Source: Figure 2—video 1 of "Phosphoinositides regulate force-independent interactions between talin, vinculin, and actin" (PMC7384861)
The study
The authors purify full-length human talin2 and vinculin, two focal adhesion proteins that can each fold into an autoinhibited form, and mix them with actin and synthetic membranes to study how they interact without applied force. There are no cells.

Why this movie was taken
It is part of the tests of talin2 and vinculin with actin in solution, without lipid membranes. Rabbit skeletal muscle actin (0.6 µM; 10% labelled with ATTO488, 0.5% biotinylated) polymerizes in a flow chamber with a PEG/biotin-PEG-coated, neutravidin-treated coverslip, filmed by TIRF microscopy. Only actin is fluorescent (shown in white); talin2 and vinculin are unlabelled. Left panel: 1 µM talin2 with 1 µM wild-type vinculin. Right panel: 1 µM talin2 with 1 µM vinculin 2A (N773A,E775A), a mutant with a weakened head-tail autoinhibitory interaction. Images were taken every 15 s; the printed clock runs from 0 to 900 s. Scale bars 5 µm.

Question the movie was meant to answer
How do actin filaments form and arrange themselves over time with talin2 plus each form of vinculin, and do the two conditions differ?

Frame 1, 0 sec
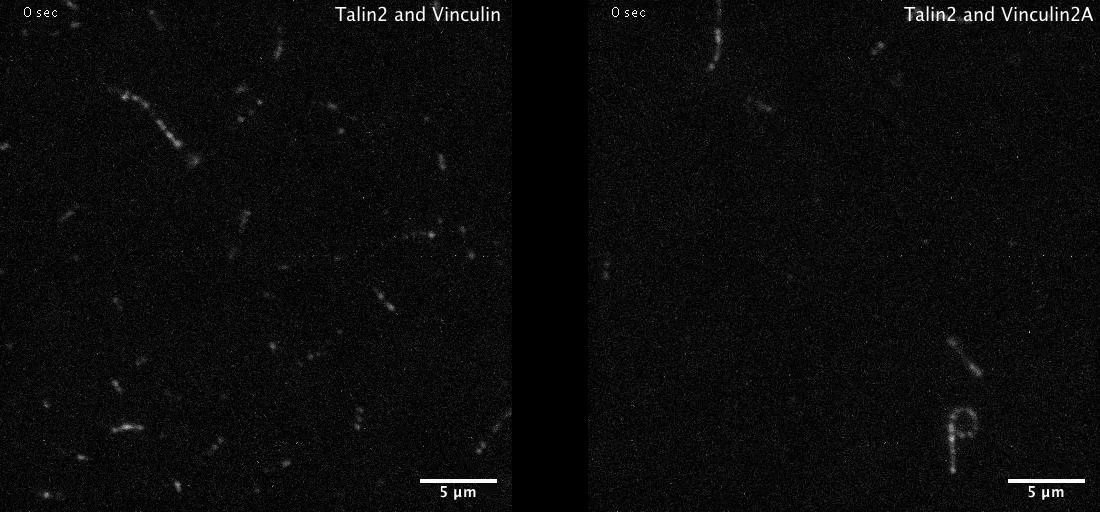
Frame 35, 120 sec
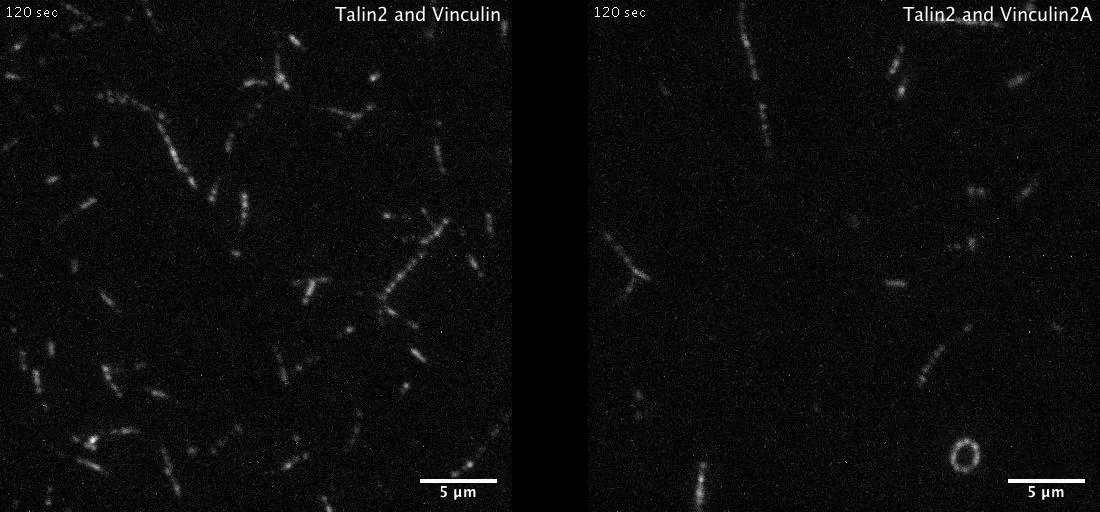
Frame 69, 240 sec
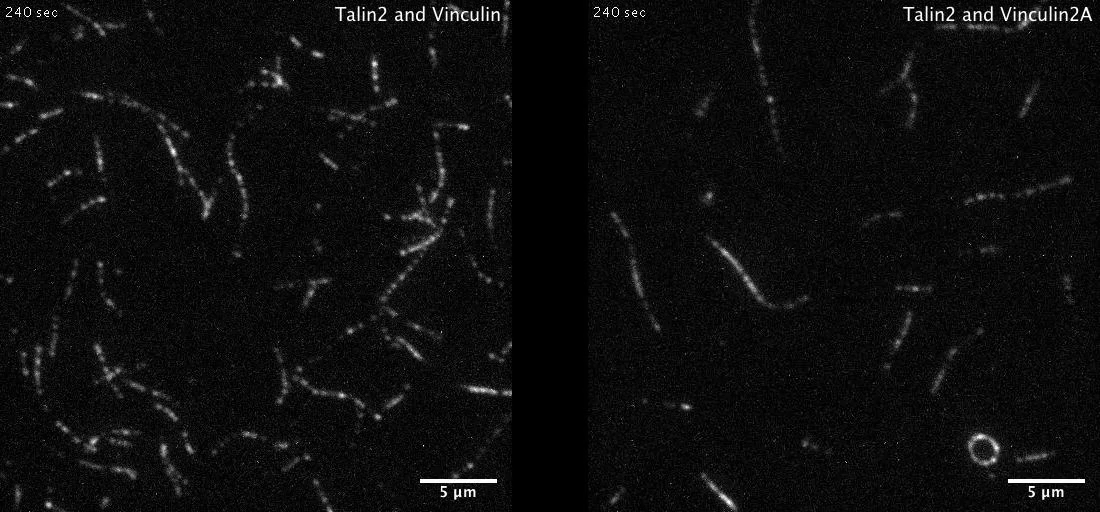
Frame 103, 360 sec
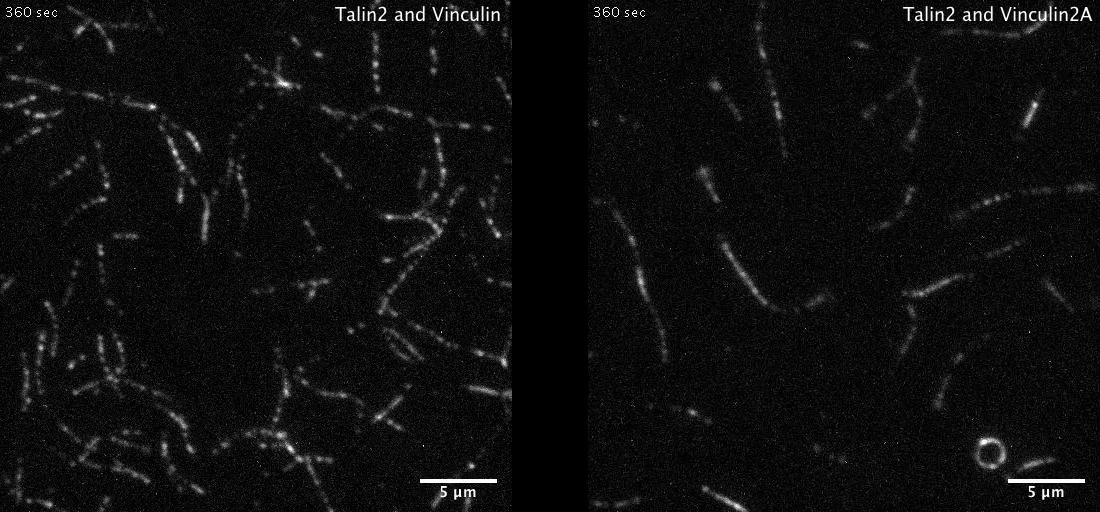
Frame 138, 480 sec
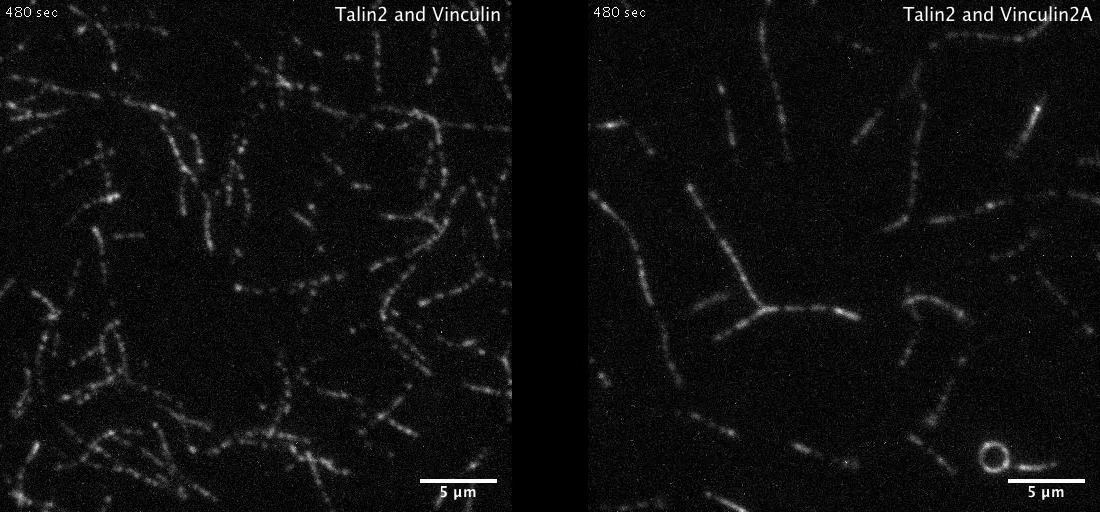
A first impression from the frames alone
A tailed actin loop winds into a closed ring of constant diameter with no motor present. Frames show the loop travelling toward its tail tip until only a ring about 2 µm wide remains by 105 s. From my notes, the ring brightens about 60% while loop plus tail together gain only about 10%, so tail actin moved into the ring. A 1 µm radius is costly to bend: with the usual persistence length near 10 µm, one turn stores roughly 30 kT, and extra turns cost about as much again. Inference: crosslinks that slide or re-form let overlap energy pay for bending, an adhesion-driven 'capstan'. The constant diameter suggests the first contact fixed the radius and later turns copied it. A talin/vinculin 2A mix driving overlap growth like this is not explained by the background.

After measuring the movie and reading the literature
Tailed actin loop reels itself into a ring
In the one event filmed, with talin and a partly opened vinculin and no motor protein added, a looped actin filament took its loose tail into the loop over about 105 seconds and ended as a brighter closed ring of the same width; what drove it was not tested.

First, what was not tested. Only one winding event was filmed. No movie shows actin with methylcellulose alone or with each protein alone, and frames are 15 s apart, so the glue and the micro-mechanism are inferred.

What is seen. In the talin2 + vinculin 2A panel a P-shaped actin filament, a loop with a straight tail, becomes a closed ring between 0 and 105 s. The tail goes from 3.25 um to nothing, unevenly, while the ring's centre-line diameter stays at 1.54-1.70 um. Ring light rises 66%, loop plus tail only 12%; tail loss covers about 70% of the ring gain. The tail was denser than the loop at the start, so it may not be a single filament. The first reader's observation is confirmed, with a radius nearer 0.83 um.

Was the tail wound in? Sparse labelling gives the filament a bar-code. Measured from the tail tip it matches in all 6 steps (r 0.63-0.92) if marks may move 0-0.32 um away from the tip, as a growing tip would give. Measured from the junction, it fails in the 2 steps where the junction moved far (r about 0); 2 other steps cannot tell the frames apart. With conserved light, this makes a cut, dissolved or defocused tail unlikely.

How? The reader proposed sliding crosslinks. In a coil of fixed circumference every point keeps the same partner, so zipping the tail onto the first turn is enough, and net sliding would change the size. Scatter in diameter still allows about 0.5 um of slip. I favour zippering (about 65%) over sliding (about 15%). The reader's idea that first contact fixed the radius fits, but that contact was not filmed. Methylcellulose at 0.25% may help: 0.2% bundles actin at a higher actin concentration. The absence of isolated rings in wild-type and control images is weak evidence, since the fields are crowded and my detector could not separate rings from crossings.

Repeats. None in 2 other movies or 3 Figure 2B fields. One ring, history unknown, is in Figure 2 supplement 3 in this condition: 2 of 7 closely inspected fields.

Novelty. The source shows that ring but I found no comment on it. The nearest opened paper, PMC7682986, has vinculin zippering, bent bundles and loop closure; anillin (PMC8319318) constricts rings by sliding. What remains is one clear event of constant-diameter tail uptake: real, modest, a new case of a known kind.

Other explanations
1) Sliding 'capstan' driven by overlap energy (the reader's version), about 15%: for, anillin slides filaments to increase overlap (PMC8319318), and the inner-end position was not resolved here; against, near-constant diameter. 2) Growth of the inner filament end round the ring, plus capture of other actin, as a contribution: likely part of the +12% total and the later brightening; as sole cause under 5%, since it does not consume the tail. 3) Tail severed, depolymerized or out of focus, under 5%: against, conserved light (+12%), marks that keep their place from the tip, visible tip; the decisive alignment rests on 2 of 6 steps. 4) Imaging or compression artefact, under 2%. The rest is unresolved, for example a tail of two filaments moving differently. Separate question, the glue: methylcellulose depletion alone about 20%, methylcellulose and proteins together or proteins mainly for the rest. The buffer has 0.25% methylcellulose, above the 0.2% that bundled 9.5 uM actin. No isolated ring was seen in the wild-type panel or in the control panels of Figure 2 supplement 3, but this is weak evidence: fields are crowded, one image each, and wild-type detector scores (up to 18) overlap those of the real ring.

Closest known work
Nearest: PMC7682986 (opened): talin-peptide-activated vinculin zippers actin filaments at 38 +/- 17 um/min, gives flexible bundles with curvature above 0.2 um^-1, and one video legend marks 'loop closure until filament breakage'. Same: vinculin crosslinks that zip, bend and close loops in TIRF. Left as new: a tail taken up into an intact ring at constant diameter (curvature about 1.2 um^-1, about 0.03 um/s, 20 times slower than that zippering) with full-length talin2 and vinculin 2A, 1 event. PMC8319318 (opened): anillin, no motor, 0.1% methylcellulose, sliding to greater overlap and rings that constrict; here no constriction. PMC2443286 (opened): methylcellulose bundles actin above 0.2%; no ring winding in passages read. PMC11532549 (opened by word search): no match for loop, rings, curved, circular, zipper. PMC8050101 (abstract only): bundled actin rings in vesicles. Depletion condensation of single filaments (Lau 2009) and actin circularization (Sanchez 2010) were seen only as references in PMC8319318; not opened, and they may already show winding of this kind.

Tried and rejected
Automatic tip outline gave wrong tips (a check failed, a check noisy), so tips were started by eye and refined. Tail lengths in a check are cut off at row 477 and not used. The 86 deg rotation at 0-15 s (r 0.46) is ambiguous and not used; rotation reverses after 90 s (-18, -46 deg), when the ring drifts freely. Following the inner filament end by its brightness step failed because of speckle. The ring detector finds the known ring but scores wild-type crossings as high, and its score for the real ring drops to 4-9 at frames 26-39, so it gives no frequency. Brightening after 195 s was not interpreted.

